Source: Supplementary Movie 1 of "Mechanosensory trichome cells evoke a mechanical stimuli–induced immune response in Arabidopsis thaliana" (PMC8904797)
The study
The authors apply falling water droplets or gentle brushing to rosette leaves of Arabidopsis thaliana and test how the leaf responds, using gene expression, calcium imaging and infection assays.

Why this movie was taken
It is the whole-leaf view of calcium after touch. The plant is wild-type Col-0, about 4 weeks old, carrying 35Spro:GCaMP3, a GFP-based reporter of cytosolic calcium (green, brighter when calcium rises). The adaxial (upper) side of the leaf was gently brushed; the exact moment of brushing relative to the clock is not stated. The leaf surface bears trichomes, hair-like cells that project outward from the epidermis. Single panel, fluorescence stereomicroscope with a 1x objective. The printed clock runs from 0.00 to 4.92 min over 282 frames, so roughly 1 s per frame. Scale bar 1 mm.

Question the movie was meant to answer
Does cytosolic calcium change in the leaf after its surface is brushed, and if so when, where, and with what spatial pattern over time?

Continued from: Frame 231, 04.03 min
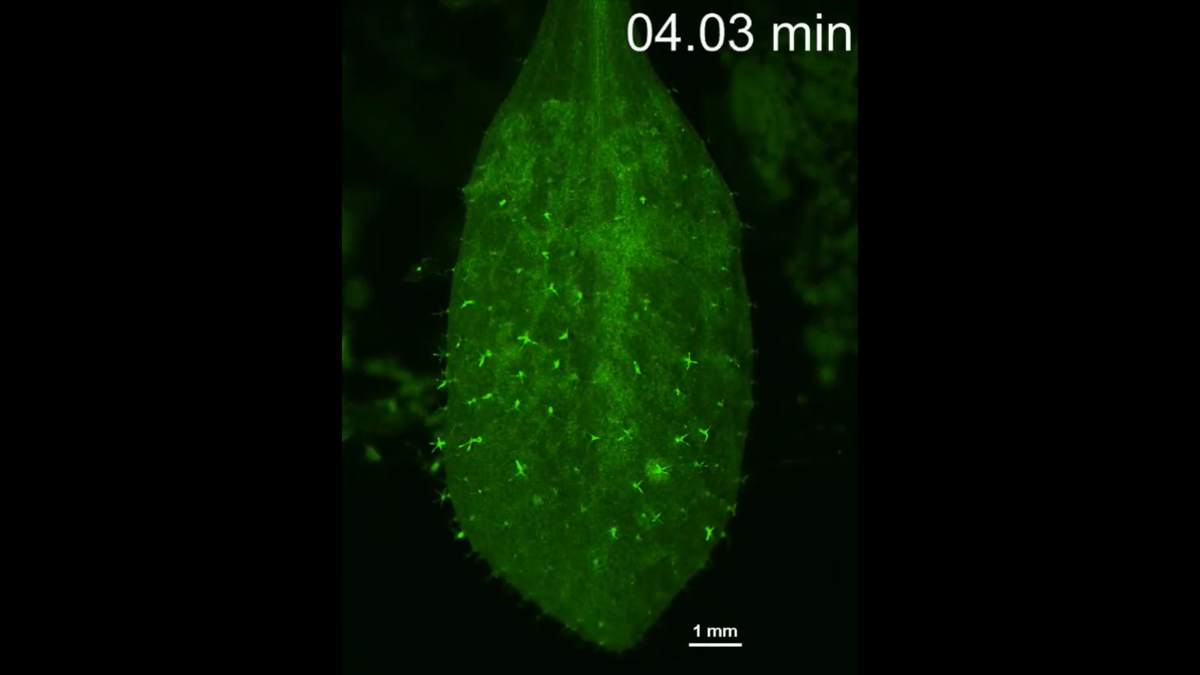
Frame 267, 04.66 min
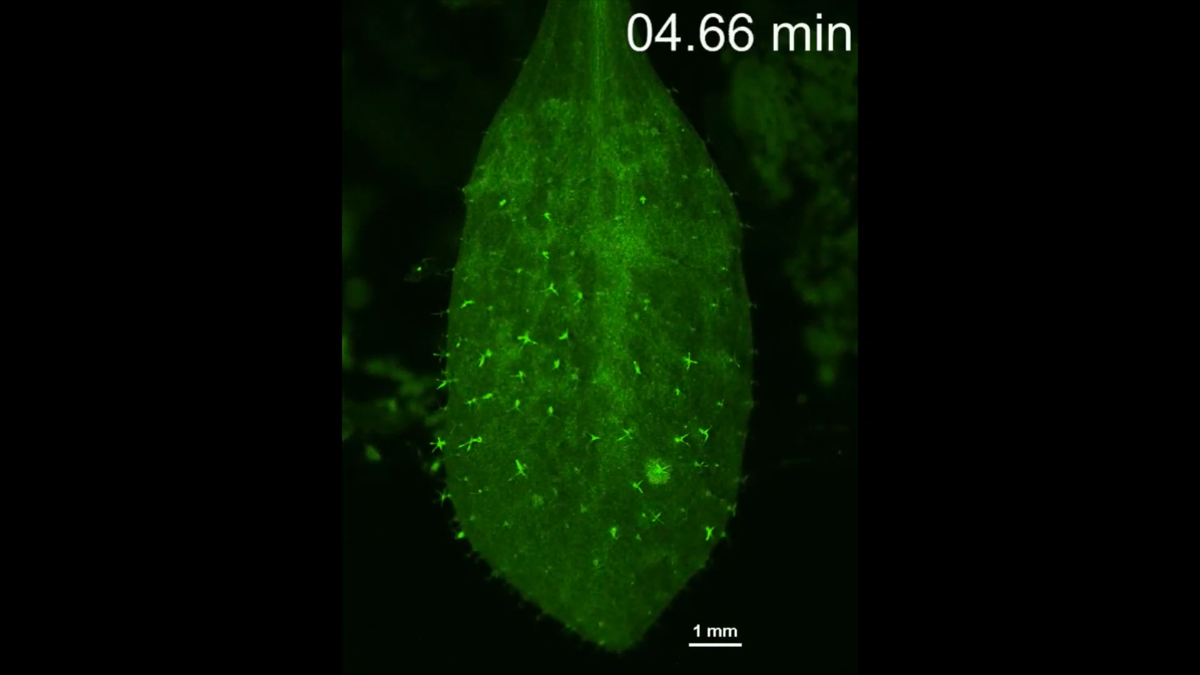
The leaf's slow second phase holds its plateau, while one trichome-centred response strengthens again. Over about 38 seconds the strip beside the midrib and the basal areas change by no more than about 2 percent, so entry or release there still roughly matches pumping. The border with the darker sector stays sharp, which again argues against a freely spreading signal. The midrib in the middle blade brightens by about 5 percent, gradually and without a travelling front, so a weak late vascular rise is possible, although light from the neighbouring strip could contribute.

In the distal half, the disc around the branched trichome right of the midrib brightens by about a fifth, becomes fuller and rounder, and widens slightly to a little over 0.5 mm, although the trichome itself does not visibly move. Slow recovery alone would not fill it in, so calcium is probably being released or is entering again in its skirt and pavement cells. Neighbouring trichomes form no new discs and no wave follows the midrib, so this late activity stays local. Its trigger is not visible.

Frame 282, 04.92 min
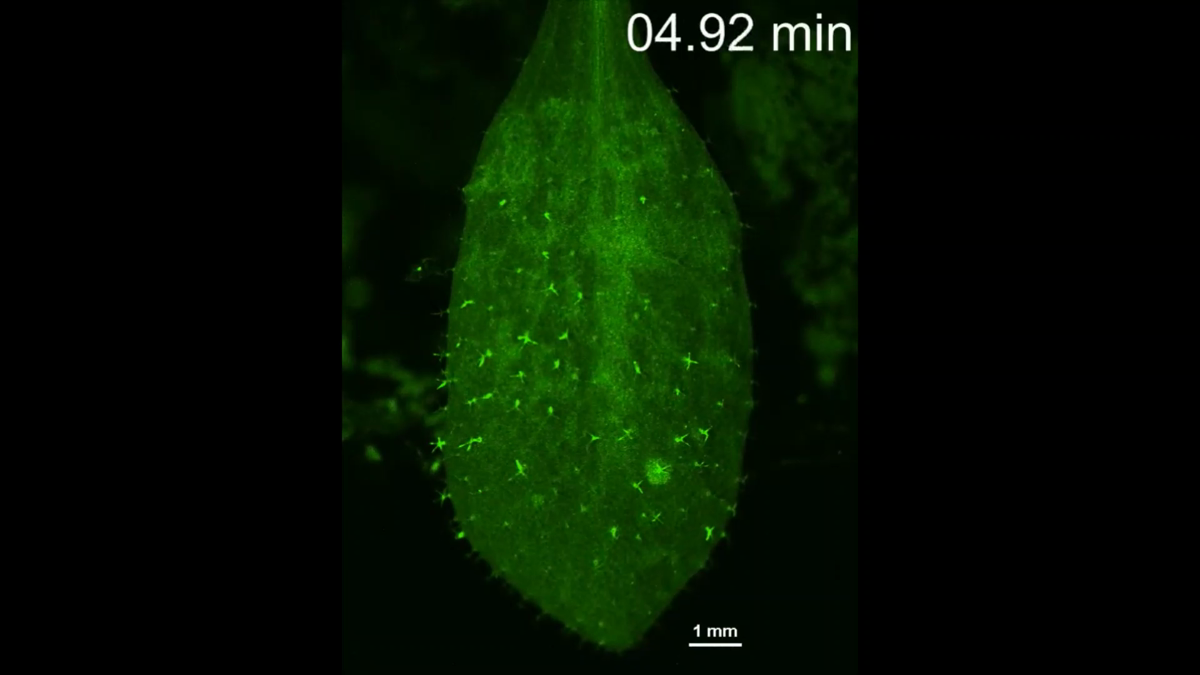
The leaf's calcium state is nearly steady over these last 16 seconds, and it has not returned to its resting pattern by the end of the movie. The strip beside the midrib, the grainy areas nearer the petiole and the midrib change no more than slight flicker or a general brightness drift would give. The border with the darker sector still does not move. The late disc around the branched trichome keeps its brightness and its width of a little over 0.5 mm, so its renewed activity has levelled off, with entry or release again roughly matching pumping.

Overall, calcium rises within seconds of brushing, first in patches and at trichomes, then outward around many trichomes for about a minute or two, overlapped by a slower basal rise that began before the discs had gone. No midrib wave is seen. This movie alone cannot prove that trichomes are required, nor explain the second phase. In the study's separate movie of a brushed gl1 leaf, which lacks trichomes, only brief small spots appear, without lasting discs, so trichomes probably do drive the discs.

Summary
The leaf senses touch through its upper epidermis, where trichomes probably act as levers that pass force to the cells at their base. Channels there probably admit calcium, GCaMP3 reports the rise, and pumps restore rest. From 0.00 to 0.48 min the leaf was quiet apart from a standing trichome signal. An out-of-focus object, probably the brush or hand, hid much of the blade at about 0.51–0.54 min. By 0.56 min irregular patches and several formerly faint trichomes were bright, and at least two trichomes had been left displaced by about 0.1 mm. The patches brightened to 0.63 min, then faded while calcium spread outward around many trichomes, at about 2–7 µm/s at first and 1–2 µm/s by 1.38 min, when most discs measured 0.3–0.5 mm across. Nearly all discs were dimming by 1.55 min, often from the centre, and most had gone by 2.76 min. A slower, grainy rise, probably calcium, began in parts of the basal half at about 1.1–1.6 min, was clear by 2.13 min, levelled off between about 3.4 and 4.0 min and persisted to 4.92 min. One distal disc never cleared and brightened again from about 4.0 min.

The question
Yes: cytosolic calcium very probably rises within seconds of brushing. Frames at 0.00 and 0.48 min show the quiet baseline, and 0.56–0.63 min show the first rise. Frames from 0.79 to 1.38 min show discs widening around many trichomes without merging into a leaf-wide wave; 2.13 and 2.76 min show their recovery and the overlapping second rise. No wave is seen along the midrib, which only brightens gradually late in the movie. The movie clearly answers whether calcium changes and maps the disc pattern well. Timing is only partly answered, because the object hides contact and the first entry. One leaf cannot prove that trichomes are required. The study's separate movie of a brushed gl1 leaf, which has no trichomes, helps: small spots appear and vanish within about 25 s, with no widening discs, so direct pressure probably gives the brief response and trichomes the discs. That leaf also brightens diffusely later, so a late rise may not need trichomes.

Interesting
1. Discs slow continuously as they widen and often dim at the centre first. Other work finds that touch waves around trichomes slow in the same way and attributes such waves to amino acids diffusing in the apoplast and opening GLR3.3 (PMC9586480). I am confident of the slowing and finite spread but unsure of the mechanism here, since a dying relay would look similar. Bending single trichomes under confocal imaging in glr3.3 mutants, or with apoplastic ATP degraded, would test it.

2. The basal half brightens slowly while the discs fade, largely over tissue that responded in the first seconds, with a fixed edge that those first patches already roughly showed. Uneven loading may therefore set the edge, and mesophyll may respond late. I am fairly sure of the rise, but not of its layer or cause. Layer-specific GCaMP, a calcium-insensitive reporter and unbrushed leaves would help.

3. One distal disc fades partly, then brightens by about a third from about 4.0 min and widens slightly, without visible trichome movement. This may be renewed calcium entry or release, perhaps after local damage. It is a single case, so confidence is low. Repeated single-trichome bending with viability staining could test it.

